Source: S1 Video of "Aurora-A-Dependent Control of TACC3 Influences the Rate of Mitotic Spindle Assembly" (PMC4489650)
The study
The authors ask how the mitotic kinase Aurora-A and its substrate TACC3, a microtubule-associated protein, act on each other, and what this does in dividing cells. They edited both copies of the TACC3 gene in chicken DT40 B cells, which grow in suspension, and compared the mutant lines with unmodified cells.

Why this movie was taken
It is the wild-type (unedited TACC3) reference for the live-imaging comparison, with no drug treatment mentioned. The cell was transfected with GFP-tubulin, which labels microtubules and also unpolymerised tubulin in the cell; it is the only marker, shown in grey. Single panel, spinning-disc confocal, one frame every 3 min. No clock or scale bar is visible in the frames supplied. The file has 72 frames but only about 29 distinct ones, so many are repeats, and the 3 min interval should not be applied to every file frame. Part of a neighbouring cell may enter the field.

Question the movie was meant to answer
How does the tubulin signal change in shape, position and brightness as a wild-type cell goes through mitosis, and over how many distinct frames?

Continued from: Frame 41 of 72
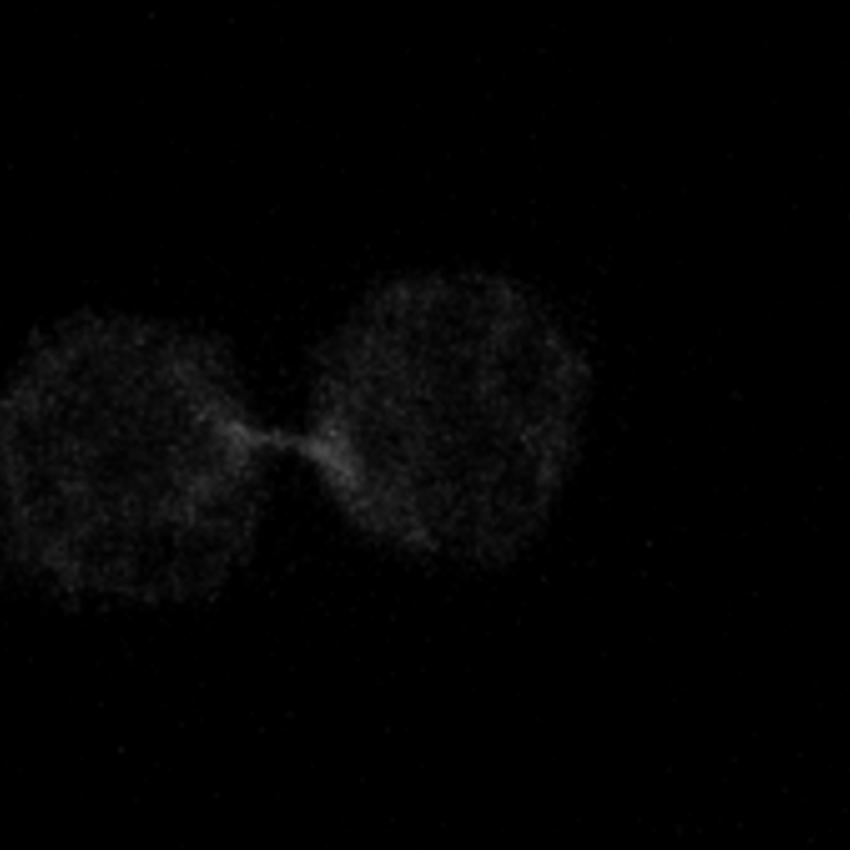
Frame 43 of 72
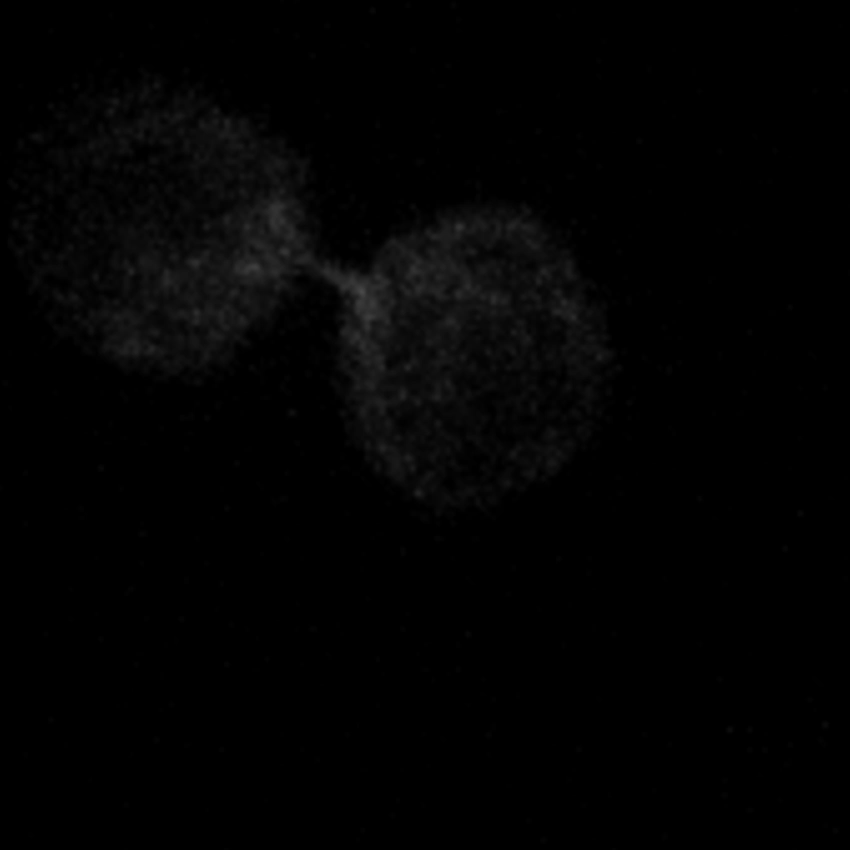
The daughters remain connected, and the tubulin near their bridge is loosening from tight bundles into broader arrays. In one daughter, the compact tuft at the bridge mouth has become a wide, diffuse patch spreading into the cytoplasm. In the other, tubulin still concentrates at the mouth and now continues as a band along the cortex beside it. This fits bundle ends splaying or depolymerising as interphase microtubules regrow, although the two cells may be sectioned at different depths.

The bridge is about as long as before and fades where it meets the first daughter. That could be local microtubule loss, an early step toward abscission in animal cells generally, but a strand tilting out of focus would look the same. A faint connection persists, so separation is not shown.

The second daughter again shows a tubulin rim around a somewhat dimmer interior, modestly supporting a re-forming nucleus. Neither daughter has a distinct centrosomal focus. The pair has moved and turned together, as expected if it is still tethered.

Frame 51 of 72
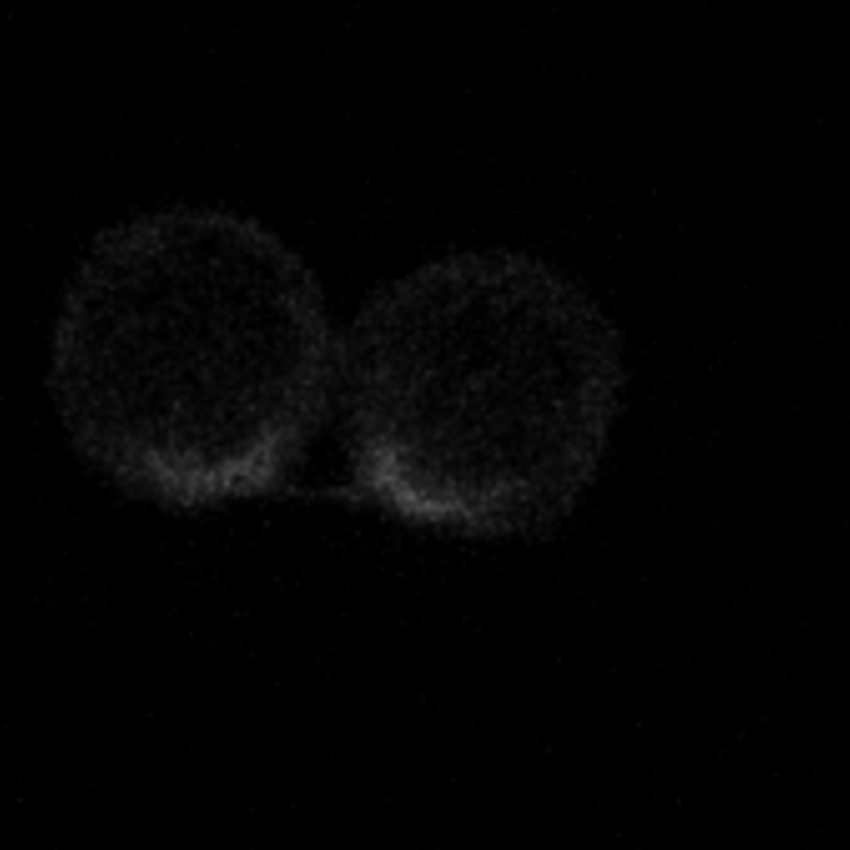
Both daughters are returning to an interphase layout, with each probably enclosing a large nucleus. Each now has a rounded, tubulin-poor interior within a thin cytoplasmic rim. Because this appears in both cells together, it strengthens the case for re-formed nuclei, though there is no DNA or envelope marker to confirm it.

Each daughter's brightest tubulin has become a crescent between the presumed nucleus and the cortex, beside the bridge. Partway through, one daughter held a compact bright patch right at its bridge mouth while its partner lay mostly outside the section, showing only tubulin arms that branched from the strand. That patch could be an aster or a bundle end seen end-on. In other animal cells centrioles often travel along the nuclear envelope toward the bridge, but reach it only occasionally and depending on cell line (PMC2893098); no centriole marker tests that here. Leftover bridge microtubules and new interphase arrays probably both contribute.

The bridge reappeared as a straight, continuous strand early in the interval, so its earlier local fading was more likely tilt than microtubule loss. It is now very thin and faint, consistent with further bundle loss, but still traceable, so abscission is not shown. It now joins the cells along one side, with their bodies nearly touching, so the daughters have probably pivoted on a flexible tether.

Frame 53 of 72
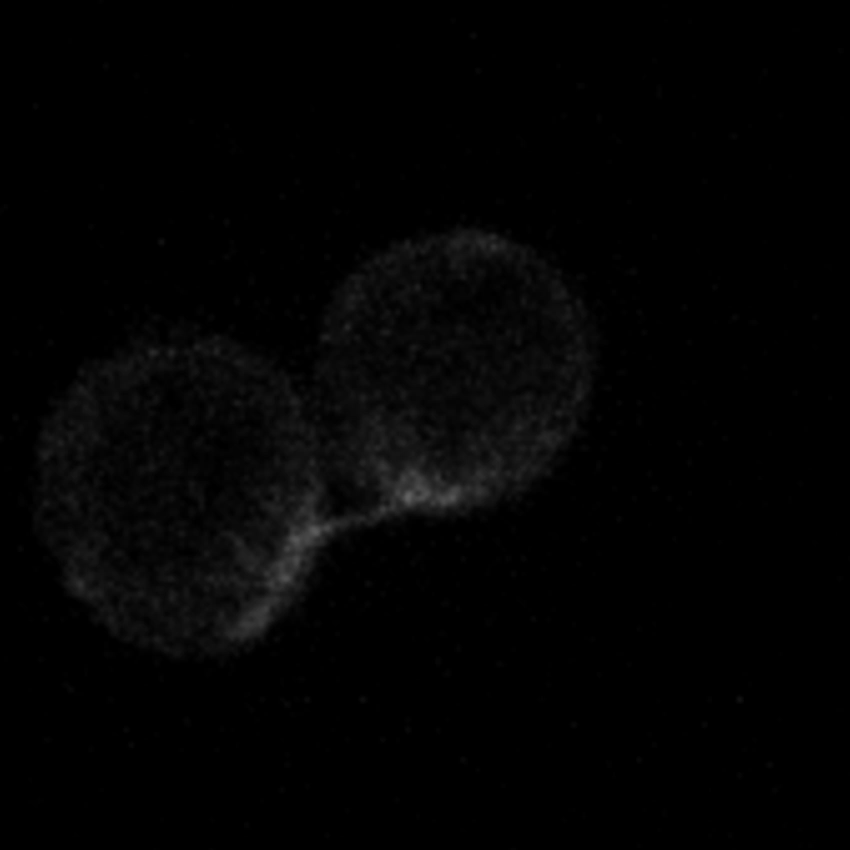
The daughters are still tethered by a microtubule-containing bridge, and that bridge has not deteriorated as I suggested. It is again a distinct, unbroken strand, brighter than before, so its earlier faintness was more likely tilt or focus than bundle loss. Abscission has therefore not happened in this section.

In one daughter, the broad crescent beside the bridge now appears as a narrower band along the cortex that runs straight into the strand. In the other, tubulin is concentrated at the bridge mouth and trails along the adjacent cortex. This continuity suggests that microtubules from the old central spindle still extend into both cells and merge with, or lie alongside, the new interphase arrays. The narrowing could be real bundling or simply a different optical section, since the pair has turned again.

Both daughters keep a large, tubulin-poor interior despite that rotation, which further supports re-formed nuclei. No discrete centrosome is resolved.

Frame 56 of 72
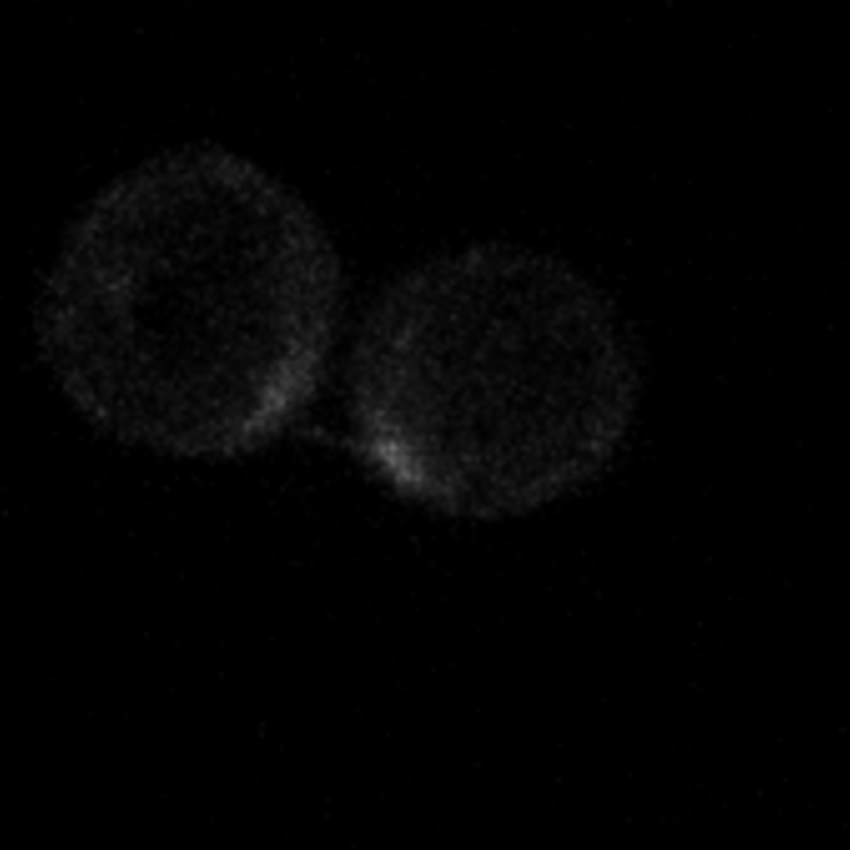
The daughters are probably still tethered, but their bridge contributes much less tubulin signal in this section. The strand that ran unbroken between them is now a faint, grainy trace, clearest near one daughter and barely traceable into the other. Bundle loss before abscission could do this. However, the bridge has faded and returned before, and the pair has turned again, so tilt out of focus is at least as likely. The cell bodies are hardly farther apart, which gives no sign of release.

Each daughter keeps its brightest tubulin on the side facing the bridge. In one it remains a compact patch at the bridge mouth. In the other, the band that ran straight into the strand is now a broader crescent just inside the cortex. That its polarity survives rotation suggests a real interphase array there, probably mixed with central-spindle remnants, though no centrosome is resolved. That second daughter's tubulin-poor interior is also better defined within its cytoplasmic ring, further supporting a re-formed nucleus.

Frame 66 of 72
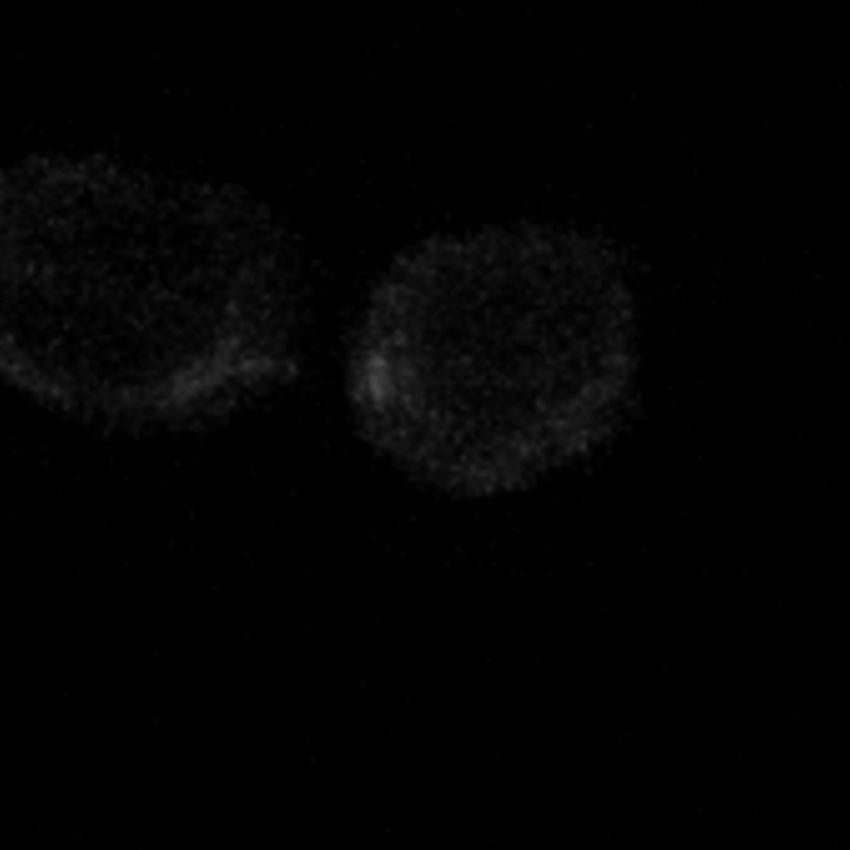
The daughters may now be separating: for the first time their bridge shows no traceable tubulin, and one cell ends in a tapered, blind-ended process. Earlier in the interval the strand persisted. It stayed thin and faint in the first two steps, with a dim middle but no lasting break, then became short and clearly brighter when the cell bodies nearly touched. The faintness in my last note was therefore not permanent bundle loss; stretching or tilt of the strand would explain it better. The dim middle could be a midbody gap or early thinning, but it was not constant.

The tapered process is probably the stump of the old central-spindle bundle, while the partner keeps a compact patch beneath its facing cortex. In HeLa cells the bridge microtubules are severed, with spastin's help, before the ESCRT-III-dependent membrane cut (PMC10908825), so loss of tubulin could precede physical separation. The membrane is unlabelled here, and the strand may lie out of focus. The cells have moved apart, but were spaced about as widely at the start of the interval while still linked, so abscission remains possible, not shown.

Both daughters keep a tubulin-poor interior, consistent with interphase nuclei.

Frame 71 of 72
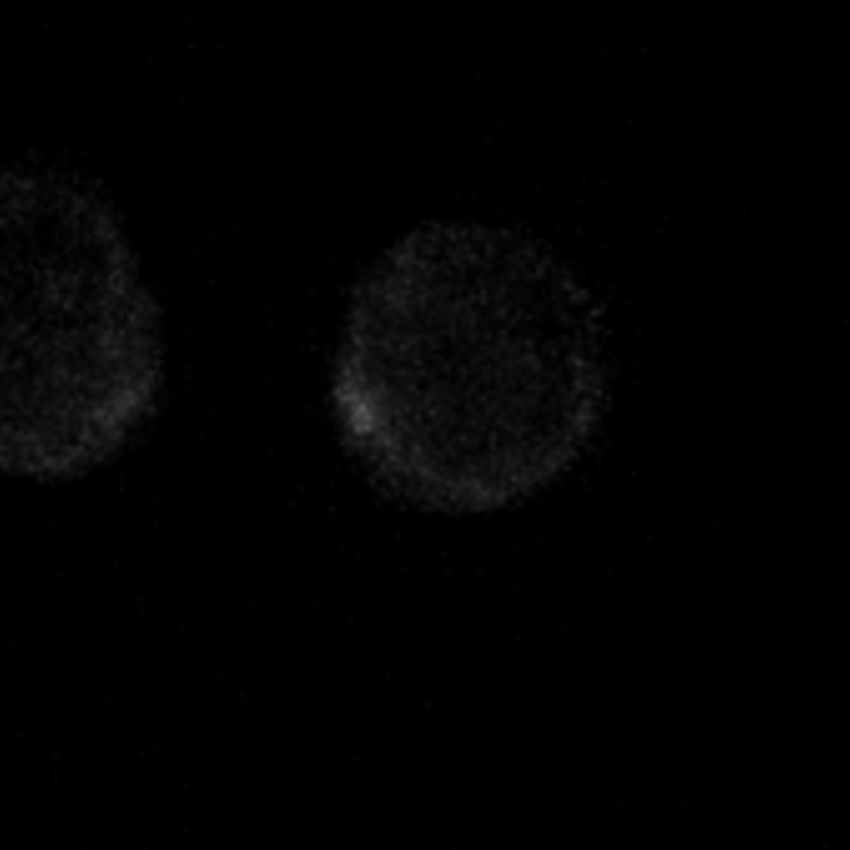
The daughters have probably completed abscission and now behave as two separate interphase cells. The gap between them more than doubled, mostly in the first part of the interval, and no tubulin strand reappeared as they moved apart. The tapered process has also gone, leaving both visible outlines smooth and rounded, as expected if the bridge stump was resorbed once tension was released. This strengthens the hint of separation in my last note. A thin membrane tether or an out-of-focus strand cannot be excluded, because the membrane is unlabelled and the partner is partly outside the field.

The fully visible daughter keeps one compact tubulin patch, which lay deeper inside the cell, beside the dim interior, before appearing at the cortex again. The cell probably rolled. A patch that persists without a visible bridge is more likely an interphase array around a centrosome than bridge remnant alone, though no discrete focus is resolved. Its thin cytoplasmic ring around a tubulin-poor interior again fits a re-formed nucleus, much like the parent's layout before mitosis.

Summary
This DT40 cell took its microtubules from an interphase-like shell through a spindle and central-spindle bridge, then back to a shell in each of two daughters. The file holds exactly 29 distinct frames, so at 3 min each it spans 84 min. At frame 1, two probable centrosomes flanked a tubulin-poor nucleus. By frame 10 (12 min) tubulin had entered the nuclear space, abruptly within one step, and gathered into two linked asters, probably prometaphase. Frames 13–28 (15–33 min) held a bipolar spindle inside dim cytoplasm, its axis swinging back and forth. The poles more than doubled their separation, probably in anaphase, by frame 31 (36 min), and a furrow had formed by frame 33 (39 min). Microtubules in the neck then compacted into a bridge that was last traceable at frame 64 (75 min) and gone at frame 66 (78 min). By frame 71 (84 min) the daughters were well apart and interphase-like. Known work assigns kinases, motors and bundling proteins to these steps; none was visible here.

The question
The movie answers this partly. Tubulin is a perinuclear shell with two foci (frame 1), brighter linked asters (10), a bipolar spindle holding about 80–85% of the signal in the section (13–28), compact separated polar masses (31), polar crescents plus a central bundle (33), a dense bridge with small polar spots (36), then bridge-side crescents around presumed nuclei (51) and separate cells (71). Spindle entry to probable anaphase took 8 steps (24 min, each end known to within 3 min), and anaphase to loss of visible bridge tubulin 14 steps (42 min). Brightness is usable for ratios within a frame: the interior went from less than about half the level of the peripheral cytoplasm to roughly three to five times it, then back toward even at anaphase. Absolute changes are less reliable, given focus and rolling. Metaphase must have been reached by about frame 28 if anaphase began in the next step, but alignment is unresolved without DNA, and TACC3's role needs the mutants.

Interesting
1. The brightest tubulin switched from the far cortex (frames 33–36) to the bridge mouths (from frame 41) and then to bridge-side crescents (frame 51). The polar spots faded as this happened, and no focus was followed across the cell. Centrosomes may have migrated toward the bridge, or bridge remnants may have seeded new arrays. The switch is fairly certain, its cause is not. Image a centriole marker such as centrin with tubulin in z-stacks.

2. The spindle axis turned about 60 degrees one way (frames 13–18), then about 80 degrees back (frames 21–28), and the cell divided close to the last orientation. The whole cell probably rolled, but the spindle could have rotated inside it, as dynein can drive in other cells. My confidence is low. Track a membrane marker in three dimensions, in cells gently immobilised, and then inhibit dynein.

3. The bridge let the daughters pivot (frame 51) and stretch apart and return (frames 59–64), and they moved beyond that range only after its tubulin vanished (frames 66–71), with a tapered stump seen on one cell. The bridge may be a flexible tether cut on one side, releasing the cells. The separation is clear, one-sided cutting is speculative. Follow a membrane label with midbody and ESCRT-III markers at shorter intervals, then deplete ESCRT-III.

